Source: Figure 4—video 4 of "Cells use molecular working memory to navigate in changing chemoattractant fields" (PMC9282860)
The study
The authors combine models of the epidermal growth factor receptor (EGFR) network with live imaging in microfluidic chambers to ask how single cells handle growth factor signals that vary in space and time.

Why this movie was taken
It tests model predictions in MCF10A human breast epithelial cells, serum-starved, with no inhibitor. The view is a greyscale single panel that looks like transmitted light; the EGF647 (Alexa647-labelled EGF) gradient is not visible. The programme was a dynamic gradient (5–245 min), wash-out, a static gradient from the same side (275–335 min), wash-out, a dynamic gradient from the opposite side (365–605 min), then wash-out to about 900 min. The printed clock runs from -5 to 894 min, so its zero is probably about 5 min later than in these times. Coloured lines are computed cell tracks: green, gradient from the first side; red, no gradient; yellow (probably the paper's orange), gradient from the opposite side. Which side is the source is not stated. Scale bar 100 µm.

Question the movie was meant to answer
How do the cells move during each gradient and during the periods without one?

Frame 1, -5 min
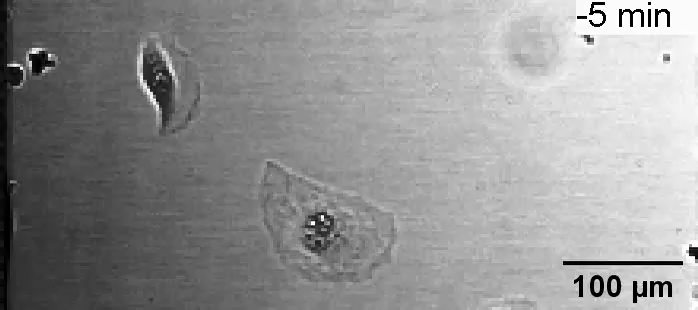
These are single MCF10A breast epithelial cells, which read EGF through EGFR on their surface. From other work, ligand-bound EGFR autophosphorylates, phosphatases such as PTPRG and PTPN2 oppose it, and vesicle trafficking recycles or degrades receptor. Signalling through Ras, PI3K and Rac can then bias actin assembly toward one side, so a lamellipodium advances while myosin retracts the rear. The experiment asks whether a cell follows a gradient, whether it keeps its direction for a while after the EGF is washed out, and whether it can still turn when the gradient is reversed.

At -5 min the cells are starved and should have little EGFR activity, although no reporter shows this. They are attached but not shapeless. The smaller cell has a thick, elongated body with a thin, crescent-shaped lamella on one flank only, so it already has a morphological asymmetry without an imposed gradient, probably from adhesion and spontaneous Rac activity. The larger cell is spread flat over about 110 µm, with a broad rounded margin, a pointed opposite corner and dark granules clustered centrally, probably vesicles near the nucleus. No track is drawn yet, and one frame cannot show whether either cell is moving, so these shapes are the baseline for judging EGF's effect.

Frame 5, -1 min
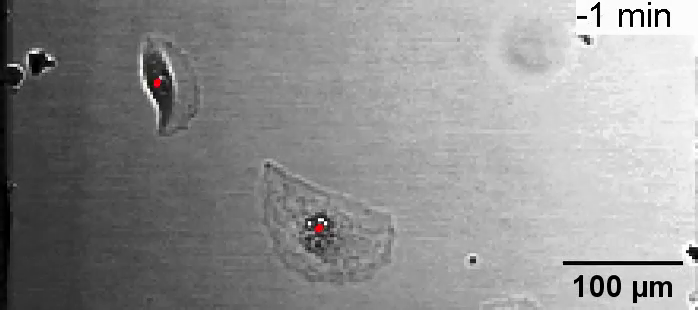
Neither starved cell is translocating or visibly remodelling: over these four minutes both stay in place, and their newly drawn tracks are still single points in the no-gradient colour. This interval is too short to show whether they drift slowly or persistently.

The larger cell keeps its outline, including the pointed corner, the nearly straight margin beside it and the broad rounded side. That margin differs by only 2–3 µm between the first and last moments, close to the finest detail resolved here and partly a small shift of the whole field, so no contraction or withdrawal can be claimed. Probably its adhesions hold the flattened edge in place, with little net protrusion or retraction while the cell is starved.

The smaller cell keeps its thin lamella on the same flank with little net advance. Its asymmetry is therefore stable over minutes but is not yet producing displacement, so the lamella alone does not predict where it will go.

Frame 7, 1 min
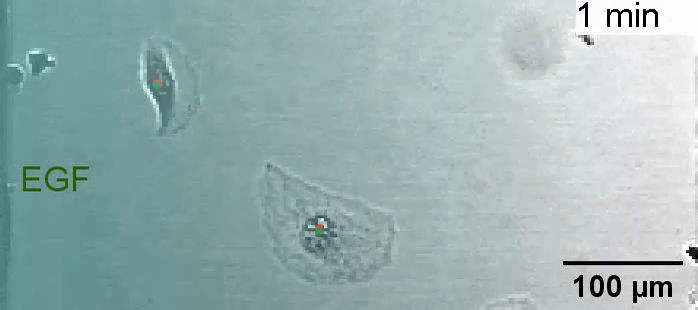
The first EGF gradient has just begun, but neither cell has visibly responded. The movie now marks the source side with an EGF label and a shading that fades away from it. The shading is probably a drawn guide, so it does not give the EGF concentration at either cell. The smaller cell is nearer the source, and its existing lamella faces away from it, so moving up the gradient would require a new front on the opposite flank or a turn. The larger cell points its narrow corner roughly toward the source, with much of its broad margin on the far side.

Both tracks have switched to the gradient code without appreciable displacement, and both outlines are essentially unchanged. From other work, EGFR phosphorylation can begin within minutes of EGF arrival, while reorganising actin and adhesions into a new front usually takes longer. The still outlines therefore cannot show whether receptors are already active, or whether enough EGF has arrived.

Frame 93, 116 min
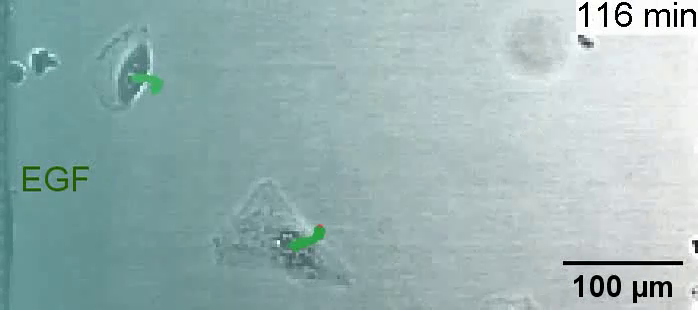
Both cells have now polarised toward the EGF source and begun to migrate, but protrusion comes well before displacement. By about 12 min the smaller cell has a thin lamella along its source-facing flank, several micrometres wide; by 41 min this has widened while the old lamella remains, leaving the cell ringed. By 78 min the far-side lamella is largely gone. Only then, from about 80 min, does the body follow the new front without turning, ending roughly 20 µm closer to the source.

The larger cell rounds off its pointed corner and starts moving earlier, at about 50 min. Between about 57 and 78 min it pulls in its far flank, leaving a straight rear and tapered tail. Its source-side edge keeps advancing to 116 min, and its centre has moved about 25 µm, somewhat obliquely to the gradient.

Probably, locally higher EGFR activity favours Rac-driven protrusion on one side while myosin retracts the other; losing the rival lamella, rather than starting the new one, seems to set when the smaller cell leaves. The shared direction supports guidance, but two cells cannot exclude spontaneous repolarisation.

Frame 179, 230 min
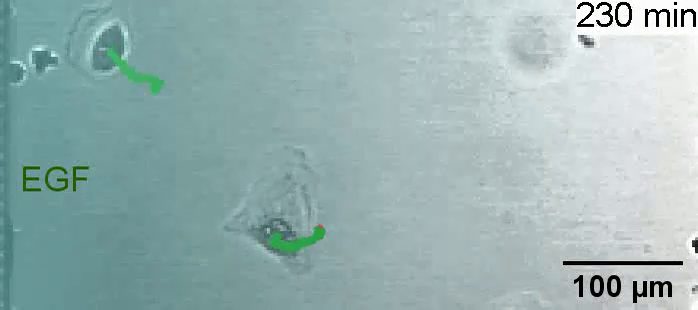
The smaller cell keeps climbing toward the EGF source, while the larger cell is losing its clear source-facing front although the gradient is still coded as on. The smaller cell barely moves until about 134 min, widens its source-side lamella by 153 min, and its compact body then follows. It travels almost 30 µm, obliquely, with the lamella now also wrapping a lateral flank. A stable front that pulls the body after it probably reflects sustained Rac-driven actin assembly.

The larger cell first extends its source-side edge slightly, then detaches its tail between 153 and 174 min, drawing it in by nearly 30 µm, probably by myosin contraction as rear adhesions release. After 190 min its source-side lamella narrows to a point and withdraws while a lateral flank spreads 20–25 µm, across the gradient. Its granular centre still advances about 15 µm overall. Protrusions probably compete for actin and membrane, so the front can wander; a weakening gradient is another possibility, but EGF is not visible.

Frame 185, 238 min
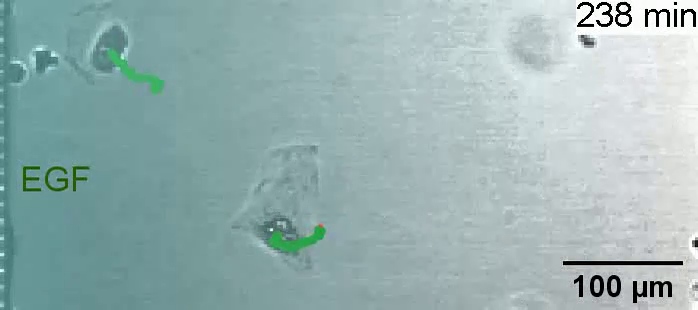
Neither cell body moves in these last minutes of the first gradient, but the larger cell continues to shift its protrusion away from the source. Its source-side point draws in by about 5–7 µm, while the lateral flank changes from a rounded tip to a broad, squared margin whose corner extends toward the far side. The granular centre stays put, so the edge is being rebuilt without carrying the body along. Probably, actin assembly is now favoured in the lateral lamella as adhesions at the old front let go. This supports the earlier reading of competing protrusions.

The smaller cell keeps its source-facing lamella, and its track does not lengthen. The lamella looks fainter and slightly wider, but a focus change also dims the halo around the body, so real spreading is uncertain.

Wash-out should follow at about 240 min. The cells therefore enter it in different states: one still polarised toward the source, the other already reorienting across the gradient. Any later turning by the larger cell could not be credited to EGF removal alone.

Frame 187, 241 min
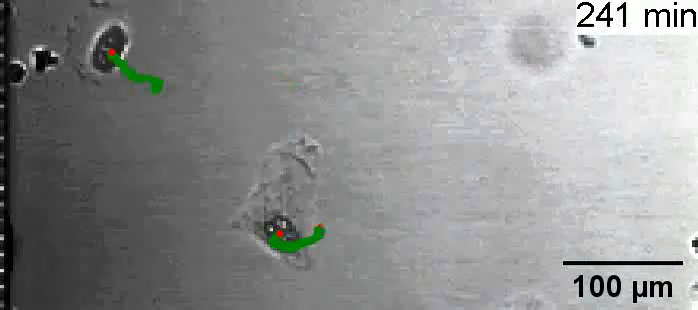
Wash-out has just begun, and neither cell has clearly responded: the EGF guide has disappeared and both tracks have switched to the no-gradient code at about 240 min, as programmed. The smaller cell stays in place and keeps its thin source-facing lamella. The larger cell keeps its granular centre nearly still; its tracked point shifts only a few micrometres, too little to call a turn.

The larger cell's lateral lamella does look different, with ridges and a folded, irregular margin where it was squared. This is probably ruffling, where actin lifts poorly attached membrane, and would fit the reorientation that began before wash-out. However, contrast rises sharply once the overlay goes, so some folds may have been there already.

One to three minutes is short for dismantling a front. EGF may still be clearing, and bound or internalised receptor could go on signalling. Persistent shape here is therefore not yet evidence of memory.

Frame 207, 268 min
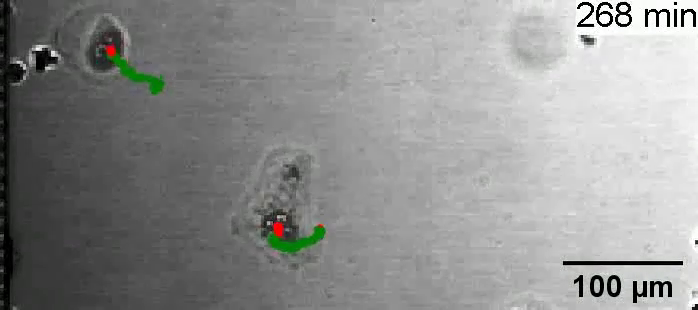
Nearly half an hour into wash-out, both cells have stopped translocating, but the smaller one still holds its source-facing front. Its body shifts only a few micrometres, while its lamella stays spread as a broad, smooth arc toward the former source. The arc's edge seems about 10 µm further out by 254 min, although changing focus makes that uncertain. Continued receptor signalling or self-sustaining Rac and actin feedback could maintain it, as could stable adhesions alone. Its polarity has outlasted the gradient, but this is not persistent migration, and the cell also paused while EGF was on.

The larger cell's lateral lamella stops spreading and calms. The folds near its tip condense into a dark patch that moves inward by roughly 15–20 µm, mostly by 254 min, as the margin becomes smooth and the tip recedes about 10 µm. This supports ruffling swept back by retrograde actin flow; gathering vesicles could look similar. Since this reorientation began under EGF, its stalling cannot be credited to wash-out alone.

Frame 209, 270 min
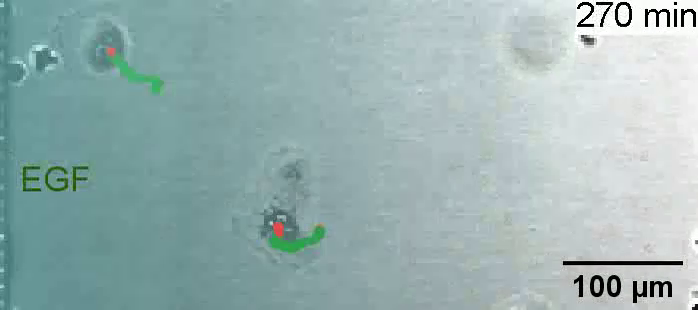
Neither cell has visibly responded to the second, static EGF gradient, which the movie's guide now marks as starting from the same side. Both bodies and the larger cell's dark patch stay in place over these two minutes, and the tracks gain no visible length. The guide lowers contrast, so the thinner lamellae cannot be compared reliably with the previous frame.

The cells meet this gradient with different histories. The smaller cell entered it with a lamella already facing the source, so it may only need to strengthen an existing front. The larger cell, extended across the gradient, would probably have to rebuild a source-facing front and retract its lateral lamella. Their receptors may differ from those of starved cells too: from other work, EGF-bound receptor is carried inward and degraded while ligand-free receptor recycles to the surface (PMC6167251). Whether sensitivity has recovered here is unknown. In the first gradient the larger body began moving at about 50 min and the smaller at about 80 min; a faster response now would fit retained polarity, but would not prove it.

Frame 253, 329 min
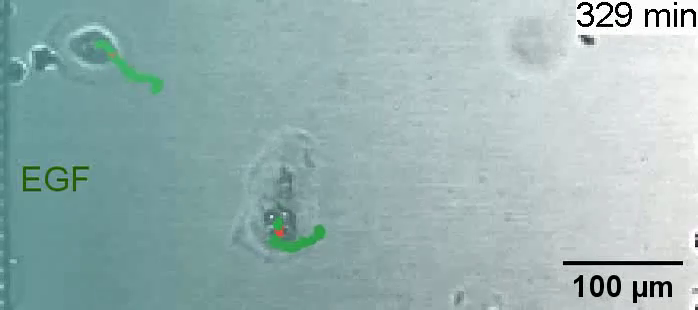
The smaller cell resumes climbing toward the EGF source, while the larger one reshapes without moving its body. The smaller cell is nearly still until 281 min, then its body creeps about 10–15 µm by 329 min. From about 308 min it changes from elongated across the gradient to elongated along it, with a tapered rear and lamella still around the source side. It sets off within about 20–40 min of the gradient's return, against roughly 80 min the first time. This fits retained polarity and perhaps renewed Rac-driven protrusion with rear contraction, but the cell also paused and restarted during the first gradient.

The larger cell's source-facing flank broadens by 292–308 min, giving a near-triangular outline as its lateral lamella narrows to a point. By 329 min that lateral tip has reopened into a ruffled margin, about 15 µm beyond its starting position, while the source side draws in to a corner. The granular centre stays put. Competing protrusions, probably both supported by EGFR signalling, seem to cancel net movement. A shared static gradient therefore does not guarantee a shared response.

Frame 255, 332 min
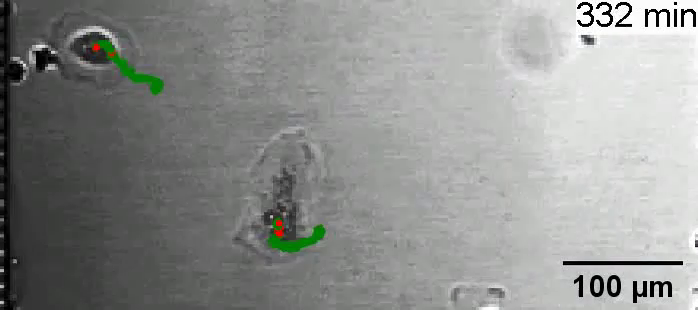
Neither cell has visibly responded to the second wash-out, which began about two minutes ago: the EGF guide is gone and both tracks carry the no-gradient code. The smaller cell keeps its compact body elongated along the former gradient, and its tracked point shifts only a few micrometres toward the old source. Its lamella now appears to surround much of the body, but removing the guide sharpens contrast, so this need not be new spreading. The larger cell keeps its granular centre, ruffled lateral margin and source-side corner in place.

Two minutes is probably too short for a front to come apart, since EGF may still be clearing and internalised receptor can keep signalling. The cells also enter this wash-out in different states: one was recently advancing toward the source, the other holds rival protrusions. The smaller cell is therefore the better test of whether direction outlasts EGF before the gradient is reversed.

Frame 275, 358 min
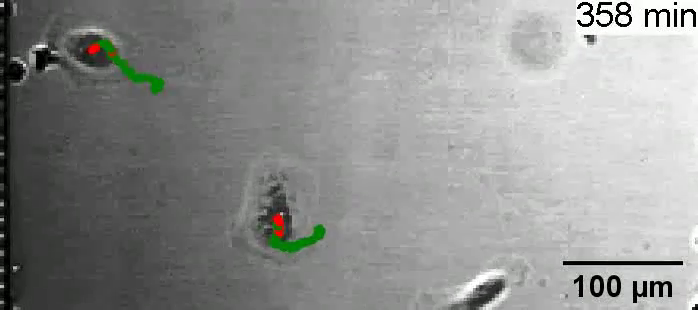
The larger cell loses its lateral protrusion during this wash-out, but its body does not move off. The ruffled margin holds until about 340 min, then withdraws by roughly 20 µm, mostly by 350 min, and the nearby granules draw closer to the centre. The source-side corner then fills out into a smooth, rounded margin by 356 min. Probably falling EGFR signalling weakens Rac-driven actin assembly while myosin pulls the flank in; competition between protrusions, seen under EGF too, is an alternative.

The smaller cell stays compact and creeps only a few micrometres, keeping some source-side lamella. Its polarity again outlasts its migration; focus changes obscure whether lamella is lost elsewhere.

A third, untracked elongated cell glides into view with a small lamella at its tip, advancing about 25 µm obliquely away from the former source, faster than the other two. The reversed gradient has not been marked yet, so this direction is probably spontaneous or retained from earlier.

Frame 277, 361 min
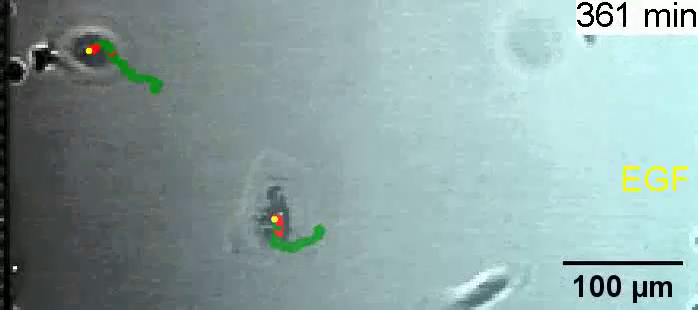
The reversed EGF gradient has just begun, and neither tracked cell has visibly responded. The movie's guide and the new track code now place the source on the opposite side, but the bodies stay essentially in place, and the tracked points shift by only a few micrometres. The guide also lowers contrast, so the fainter lamellae and granules do not show real retraction.

The cells face different tasks. The smaller cell lies farthest from the new source and entered with lamella on the side now facing away, so following the gradient would require it to dismantle that front or turn. The larger cell has just lost its lateral protrusion and has no dominant front, so it may repolarise more easily, if its receptors remain sensitive after earlier EGF exposure.

The untracked elongated cell already has its tip directed obliquely toward the new source. Because it took this heading before the reversal was marked, continuing that way would not by itself show guidance.

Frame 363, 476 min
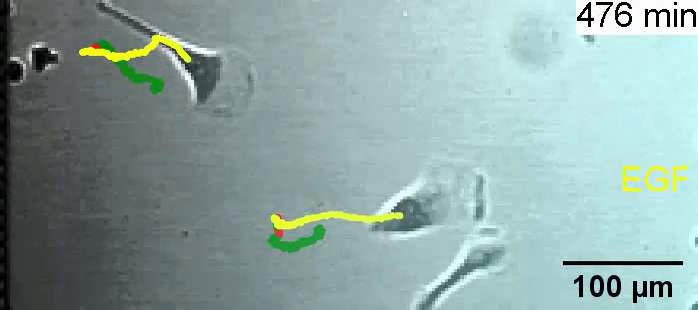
Both tracked cells have now reversed and are migrating up the new gradient, faster and farther than in either earlier one. Until about 398 min the smaller cell stays rounded and in place, keeping lamella on the old source side. From about 403 min that side straightens into a smooth rear, and by 420 min the cell has flattened across the gradient, with a broad lamella facing the new source. It then advances about 85 µm, drawing out a long tail, probably because rear adhesions release more slowly than the front pulls.

The larger cell first spreads lamella on several sides, then gathers it into one source-facing front by about 430 min. Its body travels about 105 µm, mostly after 436 min, at 2–3 µm/min, with a ruffled leading edge.

The smaller cell therefore sets off after about 45 min, sooner than in the first gradient although its front had to be moved to the opposite side, while the larger takes about 70 min. Its old front did not block reversal. Probably receptors remain responsive and redirect Rac-driven protrusion, with myosin retracting the rear. The untracked cell turned away from the source by 398 min and back by 457 min, so guidance is not uniform.

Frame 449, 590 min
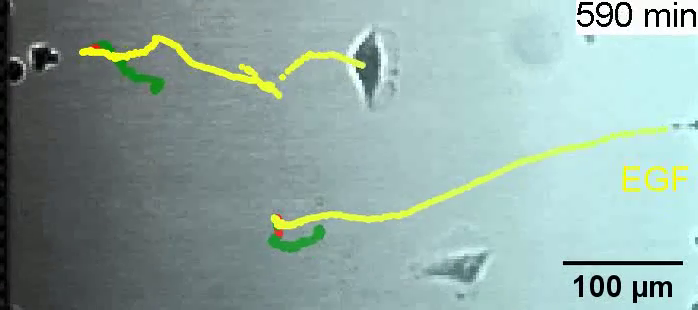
Both tracked cells keep climbing the reversed gradient, but only the larger does so without interruption. It draws out from a compact body into a broad ruffling front with a long tail and covers about 160 µm by 532 min, at nearly 3 µm/min. Its front then leaves the field, so the later slow track follows its tail and does not show the cell stopping.

The smaller cell advances until about 516 min, then loses its front while its tail is still stretched out behind it. Ruffles appear along a lateral flank at about 520 min, and by 532–537 min the old front has thinned to a point. Only afterwards, between about 542 and 553 min, does the tail pull in; lamellae then sit at opposite ends, before one source-facing crescent wins by 572 min and carries the cell on. The kink in its track partly reflects these shape changes. Because front loss comes first, tail recoil cannot have caused it. Tension from the anchored tail or competition from the lateral Rac-driven protrusion are likelier, and continuing EGFR signalling probably biased the recovery; chance repolarisation remains possible.

The untracked cell does the opposite at first: between about 489 and 508 min it withdraws its source-facing end and its body slips back about 35 µm toward its tail. It then puts out lamellae at both ends and ends without net advance, so response still varies between cells.

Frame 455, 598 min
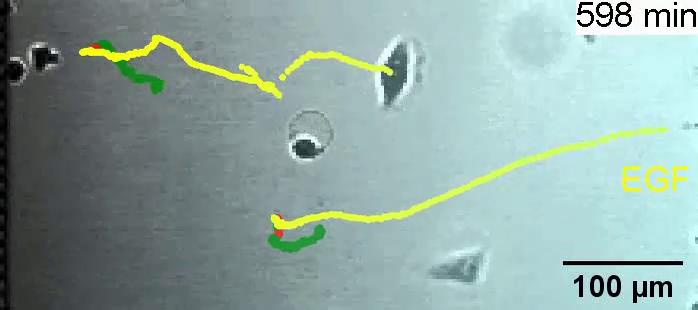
The smaller cell is now migrating steadily up the reversed gradient: its body advances about 20–25 µm in eight minutes, near 3 µm/min, matching the larger cell's earlier pace. Its body stays elongated across its path and only tilts slightly, with a thin, ridged lamella ahead and no long tail. Probably one Rac-driven front has suppressed its rivals, and myosin releases the rear as fast as the front advances. This strengthens the case for recovered polarity just before wash-out, although chance persistence remains possible.

The larger cell's last visible remnant, its tail, shrinks by several micrometres at the field edge, consistent with a rear being pulled onward. The untracked cell draws in its tail slightly without clear advance.

By 596 min a rounded, dense object with a clear bubble about 35 µm wide has appeared where nothing lay at 593 min. It then shifts and partly rotates, so it is probably a dying or detached cell with a large bleb, carried in by flow rather than crawling.

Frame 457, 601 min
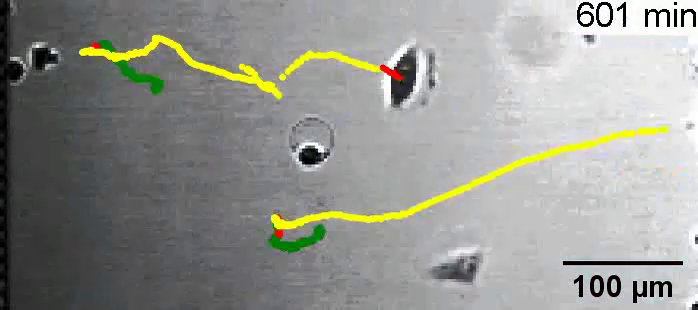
The smaller cell keeps migrating toward the former EGF source as wash-out begins, with no visible pause or turn. Its body advances about 6–8 µm in three minutes, slightly obliquely, close to its earlier pace. Its thin lamella stays ahead, its outer edge perhaps 8 µm farther on, and its rear follows without leaving a tail. The ridge looks sharper partly because removing the guide raises contrast. The no-gradient segment starts behind where the cell already was at 598 min, so its length overstates movement since wash-out.

Front assembly and rear retraction therefore remain coupled, probably through Rac-driven actin and myosin. Residual EGF or signalling from internalised receptor could still sustain this, so one minute is not evidence of memory. Unlike before the earlier wash-outs, however, this cell enters in fast motion, making it a better test.

The larger cell remains out of view, and the untracked cell is essentially unchanged. The blebbed object shifts and rotates again, consistent with passive drift.

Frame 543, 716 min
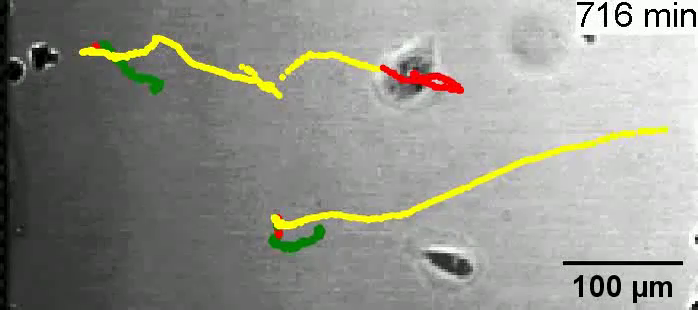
The smaller cell keeps migrating toward the former EGF source after wash-out, then loses that direction and turns back. It covers about 38 µm by 620 min, near 2 µm/min, with lamella still ahead, then slows to under 1 µm/min by 638 min as its body stretches across its path. A small ruffle then appears at its former rear. By 660 min lamella spreads there and the body has reversed. It retreats about 40 µm by 676 min, then stalls, flattening and extending an oblique process that it draws in by 716 min, when it is ringed by lamella.

Direction therefore outlasts EGF delivery by roughly 35–40 min, which fits a temporary memory of the gradient. Lingering EGFR activity or Rac–actin feedback probably held the front until it decayed, freeing rival protrusions; residual EGF or ordinary persistence remains possible. Chance could explain the reversal.

The untracked cell narrows into a spindle without clear advance. The blebbed object drifts off by 638 min, supporting passive carriage.

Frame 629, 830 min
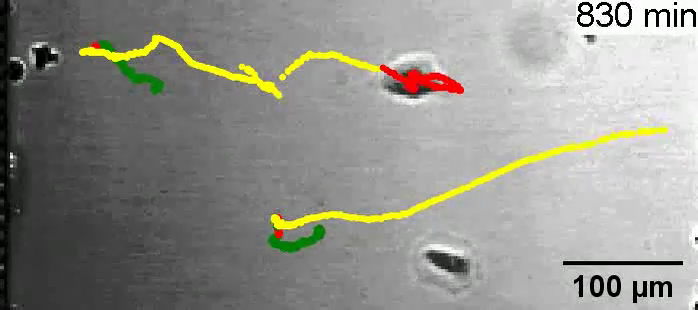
The smaller cell has stopped travelling and now keeps changing shape in place, about two to nearly four hours after wash-out. Its body wanders at most about 15 µm, across the former gradient, by about 803 min and comes most of the way back, ending within about 10 µm of where it began while its track folds into a tight knot. It elongates obliquely by 734 min, rounds up within a ring of lamella by 756–772 min, then loses most of that ring and stretches obliquely again by 793 min. By 812 min it is wedge-shaped, and by 830 min a compact body lies along the former gradient axis with a bright halo, suggesting a thicker, less spread cell.

Probably no front now lasts long enough to pull the body: with little EGFR input, Rac-driven protrusions are brief and myosin draws them back. This fits a directional memory that has expired, although the cell also paused under EGF.

The untracked cell stretches one tip by about 8 µm by 756 min, then withdraws it, again without net advance.

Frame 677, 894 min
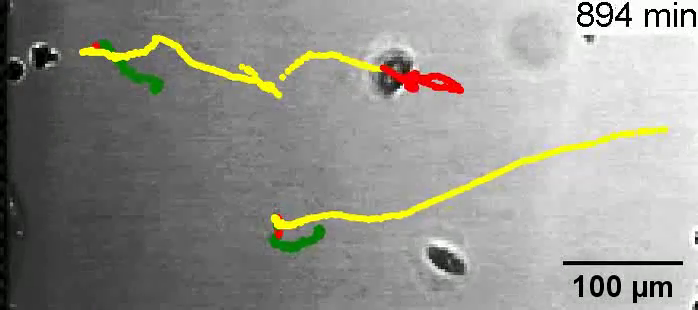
Nearly five hours after wash-out, the smaller cell still reshapes without a lasting front and ends by creeping slowly away from the last EGF source. It stretches obliquely by 852 min, then pulls in its ends and rounds up by 873 min. Its compact body next shifts about 8–10 µm by 894 min, near 0.4 µm/min against 3 µm/min under the reversed gradient, with no broad lamella ahead. Probably brief Rac-driven protrusions and myosin contraction displace it at random. The retreat overlies its older track, so the track does not show it clearly.

The untracked cell draws in its surrounding lamella by about 873 min and becomes a smooth spindle with a brighter halo, probably thicker and less spread, without advancing. Both cells thus lack sustained migration, which fits faded EGFR signalling, though prolonged starvation could contribute.

Overall, the tracked cells migrated best under the reversed gradient. Only the smaller cell tests what follows it: direction persisted for roughly 35–40 min, then was lost, consistent with temporary memory but not proof.

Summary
MCF10A cells read EGF through EGFR. From other work, receptor signalling biases Rac-driven actin assembly toward one side while myosin retracts the rear; this movie shows only shape and movement. Under the first gradient (clock 0–240 min), the smaller cell put out a source-facing lamella by about 12 min, but its body moved only from about 80 min, and the larger cell's from about 50 min; they moved roughly 50 and 30–35 µm, obliquely toward the source and with pauses. The larger cell began protruding across the gradient before wash-out. Both largely stalled at 240–270 min, although the smaller kept its source-facing lamella. Under the static gradient (270–330 min), the smaller crept about 10 µm onward while the larger reshaped in place. After the reversal at 360 min, the smaller repolarised in about 45 min and the larger in about 70, and both climbed at up to 2–3 µm/min: the smaller netted roughly 250 µm despite losing its front around 532 min, and the larger left the field. After wash-out at 600 min, the smaller kept its direction for 35–40 min, turned back, then reshaped with little net movement to 894 min.

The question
The movie answers partly. Both tracked cells moved toward the source in the dynamic gradients, slowly at first (238 min) and much farther after reversal (590 min), so earlier exposure did not lock their direction. In the static gradient only the smaller advanced, slightly (332 min). Without gradient, behaviour varied: near-stalling at 240–270 and 330–360 min, but continued directed migration to about 638 min after the final wash-out, then reversal and local reshaping (660–894 min). This fits temporary directional memory followed by its loss. In the study's movie of a single wash-out (Figure 3—video 1), another cell kept its heading for nearly four hours, covering only about 45 µm, so how long direction lasts differs greatly between cells. Here one cell carries the evidence, an untracked cell responded inconsistently, and neither EGF nor receptor activity is visible, so residual EGF and chance remain possible.

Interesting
1. The smaller cell started a new lamella within about 12 min of the first gradient, yet neither body moved until about 50–80 min. Removing rival protrusions and remodelling adhesions may therefore limit the response more than receptor activation. The lag between protrusion and movement is clear; its cause is uncertain. Imaging EGFR activity, Rac and paxillin together would show which step lags.

2. Migration was several-fold faster under the reversed gradient. Earlier EGF may have primed motility, perhaps through gene expression, but position, gradient strength or time since plating could explain it. The speed difference is clear, priming is a guess. Compare naive and pre-exposed cells in identical gradients, with and without transcription inhibitors.

3. The smaller cell kept a front at 240–270 min without travelling, whereas after 600 min it travelled on, then reversed through a ruffle at its former rear. Polarity and propulsion may be separable, and losing the front may release the rear. I am moderately sure of the behaviour from this one cell. Test with Rac and myosin reporters, and local photoactivation of Rac.

